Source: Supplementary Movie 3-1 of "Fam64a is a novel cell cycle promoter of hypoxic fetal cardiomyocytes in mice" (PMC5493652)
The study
The authors isolate heart muscle cells (cardiomyocytes) from the ventricles of fetal mice, culture them under low (2-3%) or high (21%) oxygen, and use time-lapse imaging, among other methods, to study what controls their proliferation.

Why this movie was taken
Isolated cultures contain a few non-muscle cells, mostly fibroblasts, so the authors wanted to follow living cells whose identity is marked. Cells were transduced with a baculovirus carrying sarcomeric α-actinin fused to mCherry (red), a cardiomyocyte marker. This file is the single mCherry channel; a separate file shows the same recording in phase contrast. One panel, 40 frames. The printed clock is minutes:seconds, from -120:00 to 660:00, about 20 min per frame if evenly spaced; zero is the first panel of the matching figure, not a treatment. No scale bar is visible in the two frames seen. Embryonic day and oxygen level are not stated for this movie.

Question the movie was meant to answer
How do the shape, number and red signal of marked cells behave over about 13 hours?

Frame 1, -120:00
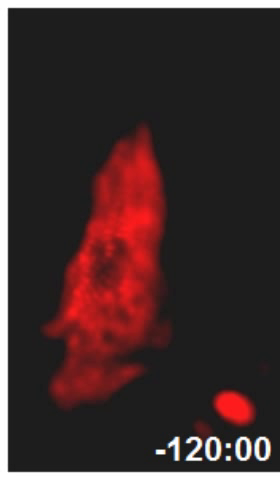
The marked cell is a fetal ventricular cardiomyocyte, well spread and in interphase, making α-actinin-mCherry throughout its cytoplasm. Sarcomeric α-actinin cross-links the barbed ends of actin filaments at Z-discs, the anchors that let myosin shorten each sarcomere; in immature muscle it also sits in smaller Z-bodies along assembling myofibrils. Here the fusion protein forms fine puncta around the nucleus and along one flank, probably Z-bodies or short Z-discs, over a diffuse signal that probably includes unassembled protein. Regular striations are not resolved, so the myofibrils may be immature or simply blurred.

The nucleus largely excludes the marker, leaving a mottled dark area mid-cell. The companion phase-contrast recording shows a single oval nucleus there with a prominent nucleolus, so the cell enters the recording mononucleate. It also shows unlabelled spread cells pressed against both flanks, so the tapered end and ragged lobes are shaped by neighbours as well as by the dish. The dimmer, lowest lobe could belong to a second cell. A compact, intensely labelled oval nearby is probably a rounded, poorly attached or dying cell.

Fetal cardiomyocytes, unlike most adult ones, can still divide while carrying contractile machinery. In neonatal rat cardiomyocytes, sarcomeres disassemble during mitosis (PMC4467976). The recording can test whether this cell rounds up, disperses its α-actinin, and yields two marked daughters or one binucleate cell.

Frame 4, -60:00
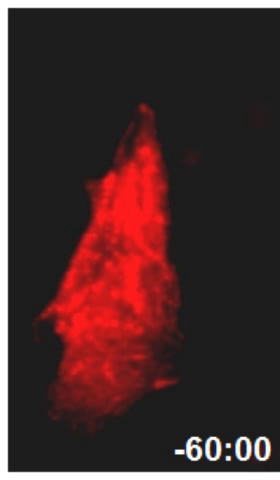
The cardiomyocyte is still spread and in interphase, extending its edges while its α-actinin gathers into cables along the long axis. The dim notch above the lowest lobe has filled with thin, weakly labelled cytoplasm, so that lobe now looks like part of this cell, probably a lamella, rather than a second cell. The tapered tip has also advanced slightly.

Fine streaks cross the broad end, and a short, strongly labelled spike marks its corner. α-Actinin also cross-links actin in stress fibres and near adhesions, so these are probably tension-bearing bundles anchored to the dish. The thicker lengthwise bands nearer the tip may be aligned myofibrils, but Z-disc spacing is still unresolved.

The body labels more strongly from -80:00, and the nuclear shadow is harder to see. Marker build-up or a thickening cell could explain both, though focus varies between frames. Nothing yet shows rounding or sarcomere breakdown. The compact oval left the field and partly reappeared at its edge, which supports a loosely attached or dead cell.

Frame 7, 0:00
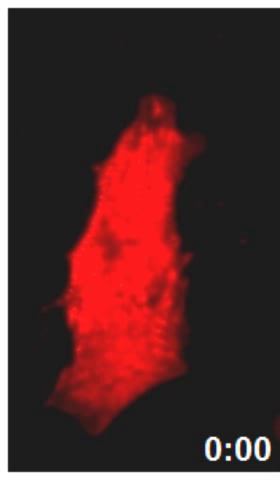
The cardiomyocyte still carries assembled contractile machinery and remains elongated and attached, with no sign of rounding. Evenly spaced α-actinin bands line one flank at -40:00, and a similar ladder appears near the broad end at 0:00. These are probably Z-discs in register, so at least some myofibrils are more ordered than the earlier notes could establish.

The cell also remodels its edges. The broad end narrows by -40:00, leaving a faint marked remnant where the corner spike was, perhaps an adhesion left behind. It then respreads into a smooth, concave margin between pointed corners, as expected when contractile actin pulls between adhesions. The tapered tip becomes blunt. The faint round bulge beside it is not a lobe of this cell: in phase contrast a small, loosely attached rounded body sits exactly there.

The marker rises sharply between -20:00 and 0:00, almost filling the nuclear shadow that was clear at -40:00. About a quarter of the cell is now saturated, so the shadow is hidden rather than lost. The companion phase recording still shows an intact oval nucleus with its nucleolus, so this is interphase and not premitotic dispersal of α-actinin.

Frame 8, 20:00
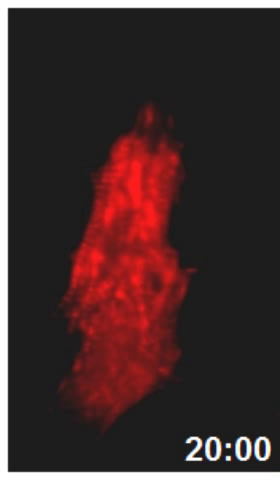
The cardiomyocyte keeps its sarcomeres assembled and its overall outline changes little. Closely spaced α-actinin bands, probably Z-discs, now line the flank near the tapered tip, and a strong lengthwise cable runs beside them, probably a bundle of myofibrils. The ladder near the broad end is no longer distinct, but that could be a local loss of order or a change in focal plane.

The marker drops across the whole cell within 20 minutes, faster than wholesale turnover of α-actinin would probably allow. Focus, exposure or saturation is a likelier cause of both the rise at 0:00 and this fall.

The tip looks thinned to strands and the lower margin is fringed with short spikes, perhaps retraction fibres. However, the tip reaches as far as it did at -20:00, and thin edges fade first when the whole image dims, so any withdrawal is slight. Ordinary contraction is enough to explain it. The cell stays elongated between its neighbours, and in phase contrast its nucleus is intact with a nucleolus, so there is no sign of mitotic entry.

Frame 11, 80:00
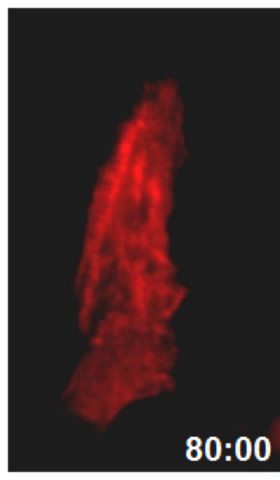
The cardiomyocyte extends its tip and draws its contractile material into long, separate bundles. From 40:00 to 80:00 the stranded tip fills with thin, weakly marked cytoplasm and advances a little in each frame, probably by actin-driven protrusion and new adhesion.

α-Actinin sharpens into a nearly continuous cable along one flank, still faintly cross-banded, and that flank loses its fringe of spikes. Myofibrils are probably aligning along the line of tension between the two ends, though a flatter cell or better focus would also separate them. Beside the cable's lower end, a poorly marked gap opens. On the opposite flank, a marked bundle braces a pointed corner, probably an adhesion under load.

A dark oval between the cables is clear again by 40:00. It coincides with the single intact nucleus seen in phase contrast, still excluding the marker, which fits interphase with no sign of wholesale sarcomere breakdown. A smaller, persistent dark spot could be a vacuole.

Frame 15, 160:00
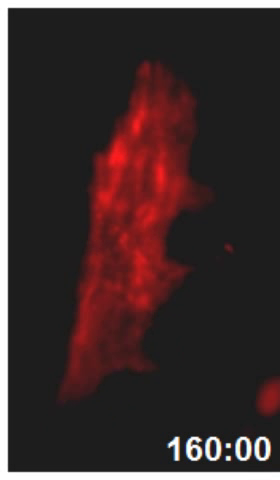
The cardiomyocyte redistributes its adhesions while its long α-actinin cables lose continuity. By 120:00 the broad end has lost one corner and drawn the other into a narrow tail, and it then thins, probably as adhesions release under contractile pull. Meanwhile the tip advances and widens. On the flank opposite the cable, the braced corner sharpens into a spike, and a thin, weakly marked lobe grows nearer the tip, mostly between 140:00 and 160:00. The margin between them curves inward, as expected of a tensed edge between two anchors.

The flank cable has broken into short bundles and patches, and its cross-bands are no longer clear. Myofibrils may be rearranging as the lines of tension shift, but blur could also hide the banding, so this is not yet premitotic disassembly. The nucleus excludes the marker from 100:00 to 140:00, then becomes indistinct. The paired dark patches at 140:00 are not two nuclei: phase contrast shows one oval nucleus there, so bundles crossing over it probably divide its shadow.

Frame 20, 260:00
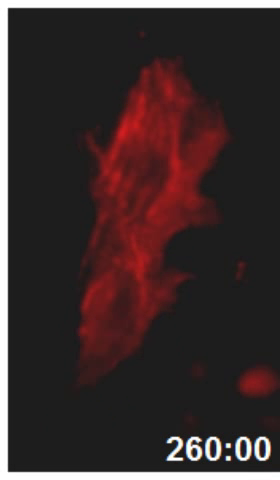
The cardiomyocyte shifts its spreading toward the tip end and splits its α-actinin into finer bundles, without rounding. From 180:00 the flank beside that end pushes out into a pointed shoulder, while at the other end the narrow tail holds until 220:00, then withdraws, probably as its adhesion lets go. A thin spur stays on the opposite flank as the margin pulls in, probably a retraction fibre.

The cables are nearly continuous again at 180:00, so their break-up at 160:00 was not lasting disassembly. By 200:00 the marker is dimmer and punctate, and by 260:00 it has resolved into slender bundles, some perhaps stress fibres rather than myofibrils. The nearby rounded body also dims at 200:00, so focus or exposure contributes to the drop.

A dark oval returns near the tip end from 220:00, where the cell's single nucleus lies. A second becomes clear in the broad end by 260:00, but phase contrast shows only smooth, thin cytoplasm there and no nuclear outline, so it is probably a thin area framed by bundles. The cell remains mononucleate.

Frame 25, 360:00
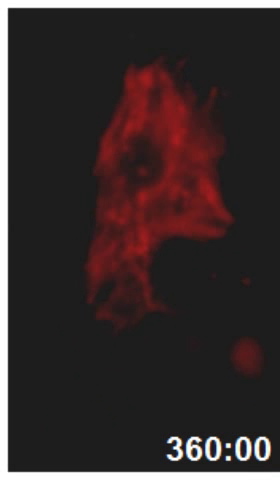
The cardiomyocyte pulls in its broad end and gathers its body around its one well-defined nucleus, still in interphase by appearance. The broad end shortens stepwise throughout, and from 320:00 its remnant is a thin, frayed mesh of α-actinin strands, as expected when actomyosin pulls against adhesions that release one by one. Its dark area is now crossed and framed by these strands, as expected of thin cytoplasm.

The nuclear oval near the tip end is clear from 300:00 and stays in place, excluding the marker, which argues against envelope breakdown. A small marked spot within it at 360:00 may be cytoplasmic α-actinin above or below the nucleus.

The mid-flank lobe advances to a point where marked bundles converge, probably a loaded adhesion. The shoulder above recedes, leaving spikes, and the notch between them fills by 360:00. Elsewhere the slender bundles give way to shorter patches. Early sarcomere disassembly is possible, but slackening bundles or blur would look similar.

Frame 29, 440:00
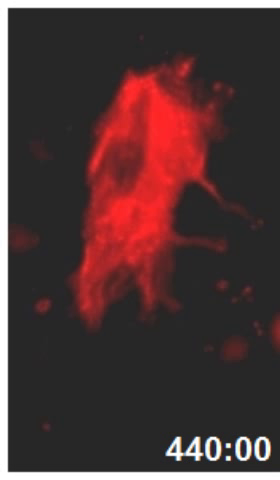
The cardiomyocyte abruptly pulls in its mid-flank lobe and gathers into a narrower, probably thicker body, its strongest withdrawal so far. The lobe's pointed anchor blunts at 380:00 and a notch cuts into it by 420:00. Most of it then collapses within 20 minutes, leaving two long, thin processes. In phase contrast a gap opens along this flank at the same time, and the processes run along strands that bridge it to an unlabelled neighbour. These are probably retraction fibres, held by surviving cell contacts or adhesions while actomyosin draws the cortex in. The broad end's mesh has already parted into prongs by 380:00.

α-Actinin beside the nucleus changes from bundles to a smooth, diffuse signal between 380:00 and 420:00, as expected if myofibrils release it, although blur could look similar. A strong streak still lines the opposite flank, so any disassembly is incomplete. The marker surges at 440:00; thickening may contribute, but the background also lifts, so exposure or display scaling probably does too.

Premitotic rounding is now more plausible, but the nucleus still excludes the marker and keeps a sharp outline and a nucleolus-like dark body in phase, so its envelope is intact.

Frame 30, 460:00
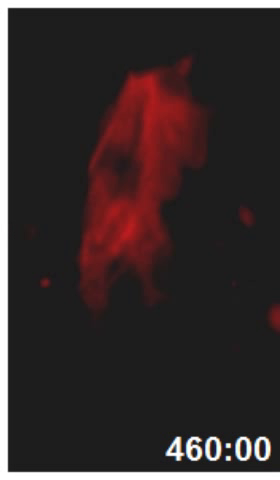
The cardiomyocyte stays spread and keeps α-actinin in bundles while its nucleus begins to change, probably as it enters prophase. A lengthwise cable runs beside the nucleus, a thin streak holds the opposite flank, and oblique bundles converge below the nucleus. Bundled α-actinin has therefore not been lost wholesale, and the smooth look before may owe much to blur at 420:00 and saturation at 440:00. Cross-bands are not resolved, so these could include stress fibres as well as myofibrils.

The two long processes are no longer visible with the marker, and blunt, weakly marked lobes now step along that flank. Strands still bridge the gap to the neighbour in phase contrast, so the processes may simply be too faint in this dimmer image rather than reeled in. The prongs of the broad end also shorten slightly, while the spike at the tip holds.

The marker falls along with the background, supporting exposure or display scaling as the main cause of the 440:00 surge. The nucleus still excludes α-actinin. In phase, however, its nucleolus-like body has disappeared and its interior has turned coarsely granular within a fainter but still traceable outline, as expected when chromatin condenses before the envelope breaks down.

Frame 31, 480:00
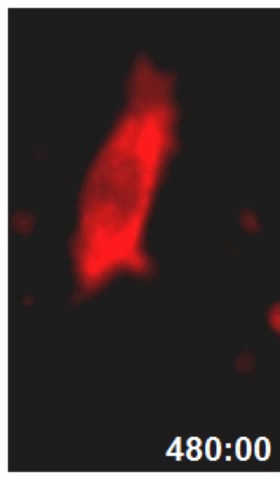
The cardiomyocyte has pulled in both flanks and both ends within 20 minutes, becoming a compact spindle, and it has probably entered mitosis; this is its most complete withdrawal so far. The stepped lobes beside the nucleus are gone, leaving an almost straight edge, and the prongs of the broad end have shortened into stubs. Actomyosin is probably drawing in the cortex as adhesions release, while a thin, weakly marked sheet still holds the tip. In phase contrast the cell has pulled clear of its neighbour along one flank, with open gaps crossed by a few strands.

The marker rises sharply through the body, while the background does not lift and the neighbouring rounded body brightens only modestly. The marked footprint shrinks by about a sixth, so the cell has probably thickened. Total signal also rises by about half, which packing alone cannot explain; focus, exposure or greater light collection from a taller cell may contribute. The separate bundles merge into smooth signal, as expected of myofibril disassembly, but saturation and blur in a thicker cell would also hide them.

A larger, hazier oval still partly excludes the marker, but the nuclear outline seen in phase at 460:00 has gone. In its place is an irregular pale zone with granules crowded around it, so the envelope has probably broken down and the oval is probably the spindle and chromosome region.

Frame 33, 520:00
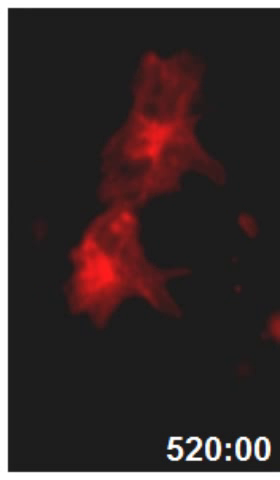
The cardiomyocyte divides: between 480:00 and 500:00 a cleft cuts across its middle, leaving two strongly marked, thickened bodies joined by a thin, faint bridge. An actomyosin ring has probably closed between separating chromosome sets. Cleavage this soon after the nuclear outline vanished fits a cell already well into mitosis at 480:00. The cell was never caught fully rounded, as adherent processes persisted at both ends and strands still tied its flank to a neighbour.

By 520:00 both daughters respread, pushing out lobes and pointed processes, and their marker falls as they flatten. Both keep α-actinin, now in patches and puncta without clear cross-bands, which fits sarcomere disassembly around division, although saturation hid its organisation at 500:00.

Each daughter has a dark area, but these cannot yet be called nuclei. In phase contrast the daughter nearer the original tip is a granular cell body without a clear nuclear outline, and its sister is hidden beneath loosely attached refractile cells. They still meet at a narrow neck, either an uncut bridge or touching margins, so abscission is unproven and fusion back into a binucleate cell remains possible.

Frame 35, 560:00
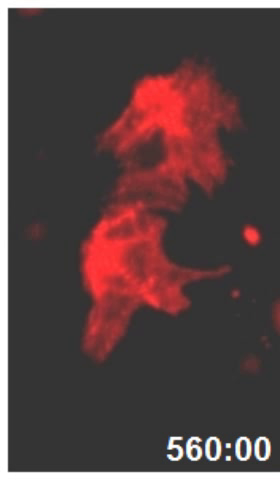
The two daughters spread apart as separate cells and rebuild actin-based architecture, with no sign of fusing back together. The daughter nearer the original tip broadens into a fan with a fringed margin. Its sister pushes out a broad new process away from the division site by 540:00, then lengthens it, along with a thin side process. Actin-driven protrusion and new adhesions are probably re-anchoring each cell.

At the neck, the fan-shaped daughter lays down curved, parallel α-actinin strands by 540:00, which widen into a thin sheet by 560:00. These resemble the transverse actin arcs of spreading lamellae rather than sarcomeres. A narrow cleft separates part of the contact, but the cells still touch or overlap, so abscission remains unproven.

Strands frame a dark oval above this daughter's larger dark area at 540:00. The larger area is nearly unmarked, yet phase contrast shows granular cell material over much of it rather than an empty gap. It may be the re-forming nucleus or thin cytoplasm beside it, but no nuclear outline is visible yet. The sister's central dark oval may be a nucleus, though refractile cells lying over it hide this in phase. The marker surge at 560:00 accompanies a brighter background and debris, so it does not show new α-actinin synthesis.

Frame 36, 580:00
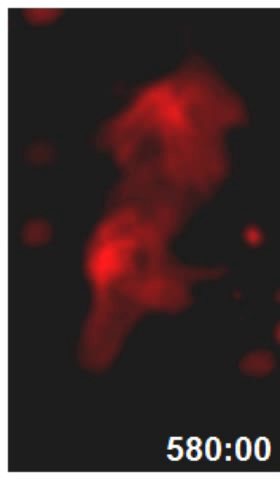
The two daughters stay spread and keep their general shapes, with little change that can be assigned to the cells. Cells and debris blur together, so the focal plane has probably shifted; the loss of α-actinin strands and arcs, and of the fringe on the fan-shaped daughter, is not evidence of disassembly.

The strongest marker now lies in one compact patch per daughter, beside each dark area. These are probably the thickest cytoplasm, which stays strong out of focus while thin lamellae fade. The sister's patch lies under a loosely attached refractile clump, seen in phase contrast, which could also alter its apparent brightness. That the patches remain well apart fits two separate cell bodies.

The cleft at the neck has disappeared. The fan's sheet may have spread over its sister, but blur alone could close so narrow a gap, so this is not fusion. The sister keeps its thin side process and its small dark oval, possibly the nucleus, and its broad process may extend slightly. The fan's dark area now sits above background, though light spilling in could contribute. In phase it lies at the edge of a dark, granular cell body, so a nucleus there is plausible but not yet outlined.

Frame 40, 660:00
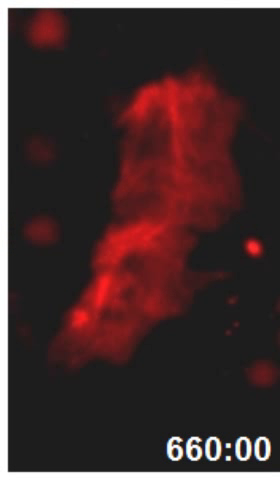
The two daughters remain distinct and rebuild tension-bearing architecture about 160 minutes after cleavage, with no sign of fusing back together. Their α-actinin strands return by 600:00, confirming that the 580:00 loss was focus. The fan-shaped daughter extends a long central cable and takes on a more rectangular outline as its pointed shoulder and tip withdraw. Its sister widens the broad process, splays its end by 640:00, and by 660:00 carries a strong bundle and compact patch along that flank, probably actin anchored near new adhesions. Cross-bands are not resolved, so rebuilt sarcomeres cannot be claimed.

The fan's dark area persists beside the cable and stays above background. In phase contrast a rounded nucleus with several dark nucleolus-like bodies is now outlined at that place by 640:00-660:00, so this daughter has re-formed one nucleus. The sister also keeps a dark oval, with smaller dark spots below it by 660:00, but the refractile cells lying over it hide its nucleus in phase, so one nucleus there is plausible and unconfirmed. The daughters' margins still touch or overlap, leaving abscission unproven, but both clearly inherited the cardiomyocyte marker.

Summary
A fetal cardiomyocyte remains contractile muscle while still able to divide. α-Actinin anchors actin in Z-discs, stress fibres and adhesions, so its marker reports both myofibrils and cell tension. From -120:00 to 460:00 the parent cell, pressed between unlabelled neighbours and with one nucleus, stays spread and remodels its edges. Banded α-actinin, probably Z-discs, appears from -40:00 to 80:00, followed by finer bundles and patches. The broad end retracts from about 220:00, and the mid-flank lobe collapses at 440:00, opening a gap to a neighbour. In the companion phase-contrast recording the nucleus turns coarsely granular at 460:00, probably prophase, and its outline is gone at 480:00, when the cell is a compact, strongly marked spindle. By 500:00 a cleft has split it, probably through actomyosin ring closure. Both daughters are respreading by 520:00. By 540:00-560:00 they carry α-actinin strands, and by 660:00 long cables and bundles, without resolved cross-bands. They stay distinct with no sign of fusion, but their margins touch or overlap, so abscission is unproven. One daughter shows a single re-formed nucleus in phase by 640:00-660:00; the other's is hidden by overlying cells.

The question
The movie answers clearly for number and shape in this one cell, and partly for signal. One marked cell elongates, remodels and withdraws (-120:00 to 480:00), cleaves (480:00 to 500:00), and becomes two spreading marked bodies (520:00 to 660:00). Both keep the marker, supporting division of a cardiomyocyte rather than a contaminating fibroblast, provided the promoter is muscle-specific; the early cross-bands support muscle identity independently. The signal moves from bands and bundles to a smooth, intense state at 480:00, then to patches and new strands. Focus, thickness, exposure and saturation prevent reading intensity as protein amount or proving sarcomere disassembly. One cell, with oxygen unstated, says nothing about division frequency or oxygen's effect.

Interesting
First, the cell divides without a fully rounded stage being captured, keeping adherent processes and strands to a neighbour. Residual adhesions, cell contacts or myofibrils may resist rounding. Confidence is moderate, since a brief rounded stage could fall between frames. Image every 1-2 minutes with DNA and adhesion markers.

Second, α-actinin bundles persist at 460:00, when the nucleus already looks prophase-like and at most 40 minutes before the cleft. Any disassembly may therefore be late and rapid, or incomplete. In neonatal rat cardiomyocytes, striations fade within about 30 minutes in prophase, protease inhibitors do not block this, and CDK1 inhibition brings sarcomeres back (PMC4467976). Confidence is low to moderate, because the bundles may be stress fibres and saturation hides their fate. Use confocal imaging with titin or myomesin and a mitotic marker, and inhibit CDK1 during mitosis.

Third, the daughters rebuild cables and arc-like strands but show no resolved cross-bands about 160 minutes after cleavage. In the rat cells, striations start returning at the cell margin in late telophase (PMC4467976), so either sarcomeres recover more slowly here or blur hides them. Confidence is low. Follow daughters longer with high-resolution α-actinin, actin and paxillin imaging, and record when beating returns.

